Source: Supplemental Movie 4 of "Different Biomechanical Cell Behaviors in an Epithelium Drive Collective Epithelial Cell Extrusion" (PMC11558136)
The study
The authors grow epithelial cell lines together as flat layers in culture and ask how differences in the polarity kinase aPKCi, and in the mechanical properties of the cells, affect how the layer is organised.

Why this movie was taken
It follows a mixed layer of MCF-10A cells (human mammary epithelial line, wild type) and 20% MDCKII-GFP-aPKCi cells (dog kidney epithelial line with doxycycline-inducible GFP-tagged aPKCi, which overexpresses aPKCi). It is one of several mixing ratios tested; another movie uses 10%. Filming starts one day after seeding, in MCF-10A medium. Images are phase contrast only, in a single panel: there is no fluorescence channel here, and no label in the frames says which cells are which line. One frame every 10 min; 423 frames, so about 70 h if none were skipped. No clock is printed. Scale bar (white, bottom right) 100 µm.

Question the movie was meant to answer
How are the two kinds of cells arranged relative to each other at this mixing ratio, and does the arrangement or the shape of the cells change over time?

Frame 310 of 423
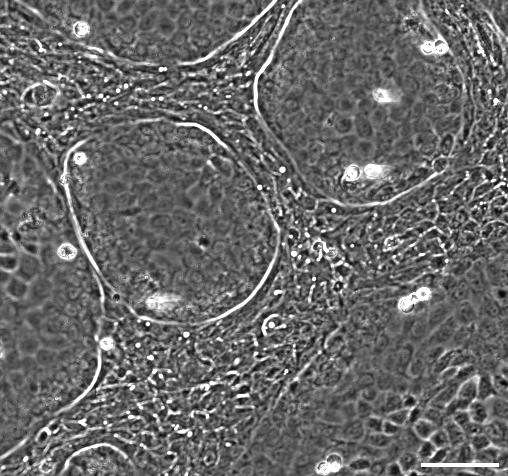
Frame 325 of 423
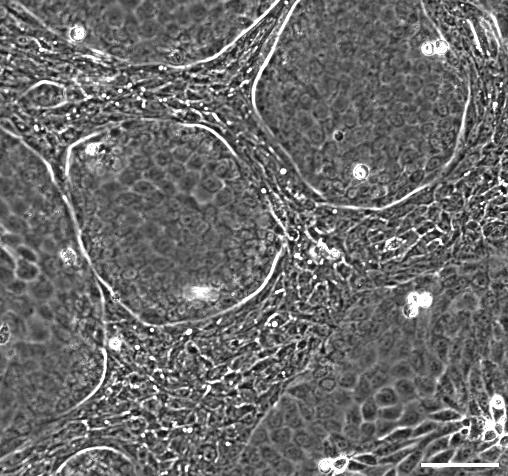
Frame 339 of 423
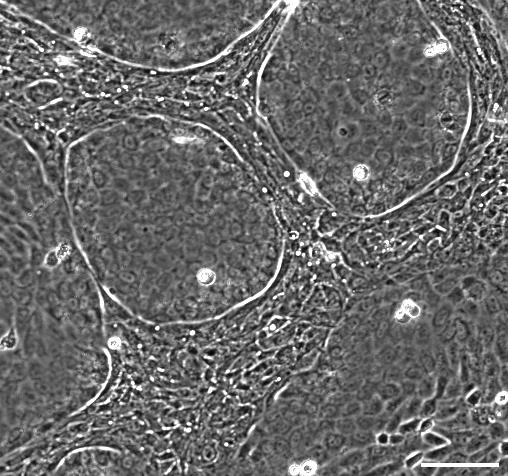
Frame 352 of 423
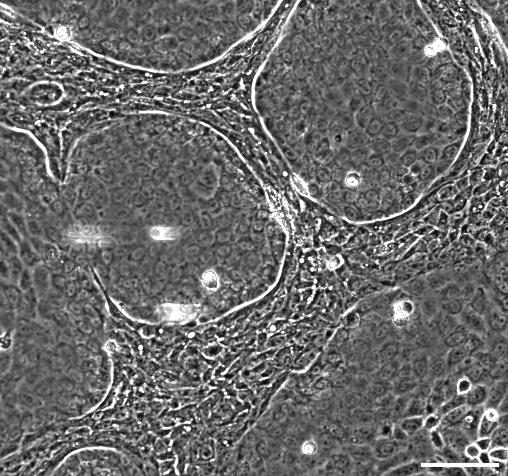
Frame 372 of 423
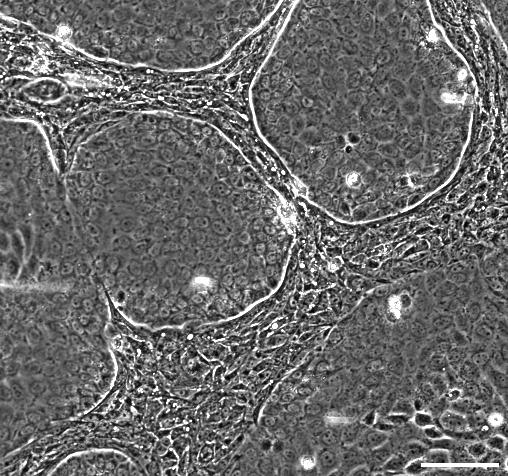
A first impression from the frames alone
Two islands touch, stall for hours, then fuse by losing a segment of border, and afterwards zip from one fork only. Seen: the band between the islands thins to one bright border by about frame 310. The border persists through frame 339 and is lost over roughly 120 µm by frames 350-352. The lower fork then retreats while the upper fork, still filled with band cells, barely moves. Inference: contact between like islands is not enough for fusion. Removal of a last, perhaps unresolved, layer of the other line may be the slow step, after which like junctions form. A delay followed by abrupt opening resembles film rupture between droplets more than gradual zipping. A slow build-up of tension or of junctions at the contact would also give a delay.

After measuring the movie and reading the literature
Two like-cell islands touch, wait, then merge
In one measured case, two islands of dog kidney cells squeezed the human cells between them down to a single bright line, kept that line for about five hours, and then lost it over the next two to three hours, so that the two islands became one.

The test that would explain this event, labelling both lines with actin and E-cadherin at the seam, does not exist in these data. What can be said is that in one measured pair, islands of MDCKII-GFP-aPKCi cells reached apparent contact, kept a border for hours, and then merged.

Two rims with a thin dark core between them become one bright line by about frames 298-304. I traced the line in every frame and divided its brightness by other island rims to allow for focus. It stays near its starting value to about frame 330, roughly five hours, and is at the no-seam level by 351. A control rim brightens during the final loss, so defocus alone does not explain it, although two of the four controls were poor. The seam does not return in the remaining 12 h.

Whether the loss is abrupt depends on the threshold. Counting anything above 0.3 of the starting brightness, the line is complete at 339 and gone at 351, as the first reader said. Counting above 0.5, nearly half is already lost by 339. The upper half weakens early, while the lower half collapses within two hours. The earliest loss is inside the upper-middle seam and spreads both ways, further downwards. A short gap nearer the top opens and closes again at about 316-332. Afterwards the lower fork pauses about three hours and then moves about 90 um; the upper apex moves about 13 um (by eye).

A trapped MCF-10A remnant is plausible, because a dark core is seen before contact and in the retreating stub afterwards. Nothing is resolved within the line during the stall. Like cells already touching, and slowly dismantling rim actin cables such as those in Fig 3D, would also give a delay. The internal start and quick final loss keep film rupture possible; the early weakening, re-closing gap and fork pause speak against it.

A second pair in this movie passes from dark strand to line to no line over hours, by eye only. Another pair remains separate. Five other movies show no comparable pair in the frames viewed.

Fig S1G draws separate outlines at 48 h and one joined outline at 72 h; the passages read describe no delay or fusion. MDCK sheets are known to fuse on collision, and domain coalescence is standard in sorting models. This is a new example of a known kind. The delay after contact is the new part, and rests on one measured event.

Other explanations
(1) The islands already touch from about frame 301, and the delay is the time to dismantle rim actin cables or a height step and build junctions (about 30%). For: bright smooth line; the paper shows apical actin cables at island rims (Fig 3D; text). Against: dark-cored stub after opening. No actin data at a seam between islands.
(2) Film-rupture-like opening, as the reader proposed (about 17%). For: weakening starts inside the seam and spreads both ways, forks remain at both ends, and at the 0.3 threshold all loss falls within about 2 h. Against: the upper half weakens hours before the lower, an early gap re-closes, and the lower fork pauses about 3 h. No recoil was measured.
(3) Optical: focus, cell height or one island riding over the other, without true fusion (about 8%). For: focus varies and an early gap re-closed. Against: a control rim brightens as the seam vanishes, no return in 12 h, nuclei lie across the site, and the lower fork retreats.
Why only the lower fork advances is untested: fork geometry or MCF-10A packed in the upper notch would both do.

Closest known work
Nearest opened: PMC9276766 (tessellated tissue sheets; passages read). Same: MDCK sheets collide, fuse at the interface, and only later move as one tissue. Differs: free space, not another line, lies between them. 
PMC8389523 (Durand 2021; passages read). Same: like domains coalesce during sorting. Differs: simulation, with cluster diffusion rate limiting.
Abstracts only, not opened: PMC7387529 (spheroid fusion beyond liquid drops), PMC7008250 (epithelial zippering in neural tube closure), PMC5282066 (contractile interfaces between unlike cells).
PMC11558136: source, passages and figures read.
Left as new: an hours-long delay between apparent contact and loss of the border, with another cell line between, in one measured event.

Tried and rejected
A simple top-to-bottom loss: rejected on re-reading a check, since rows 25-35 go later than rows 40-65. A firm choice between gradual and abrupt loss: depends on threshold. Two-rim separation by peak finding: erratic, and often gave two peaks where the images show one line. Raw brightness: affected by focus. First kymograph: saturated and included forks. Rows below 115 follow the lower fork and were not used for loss times. Not done: quantifying the second pair, tissue recoil at opening, labelled imaging. Search for film drainage between tissues: fluid droplets only.

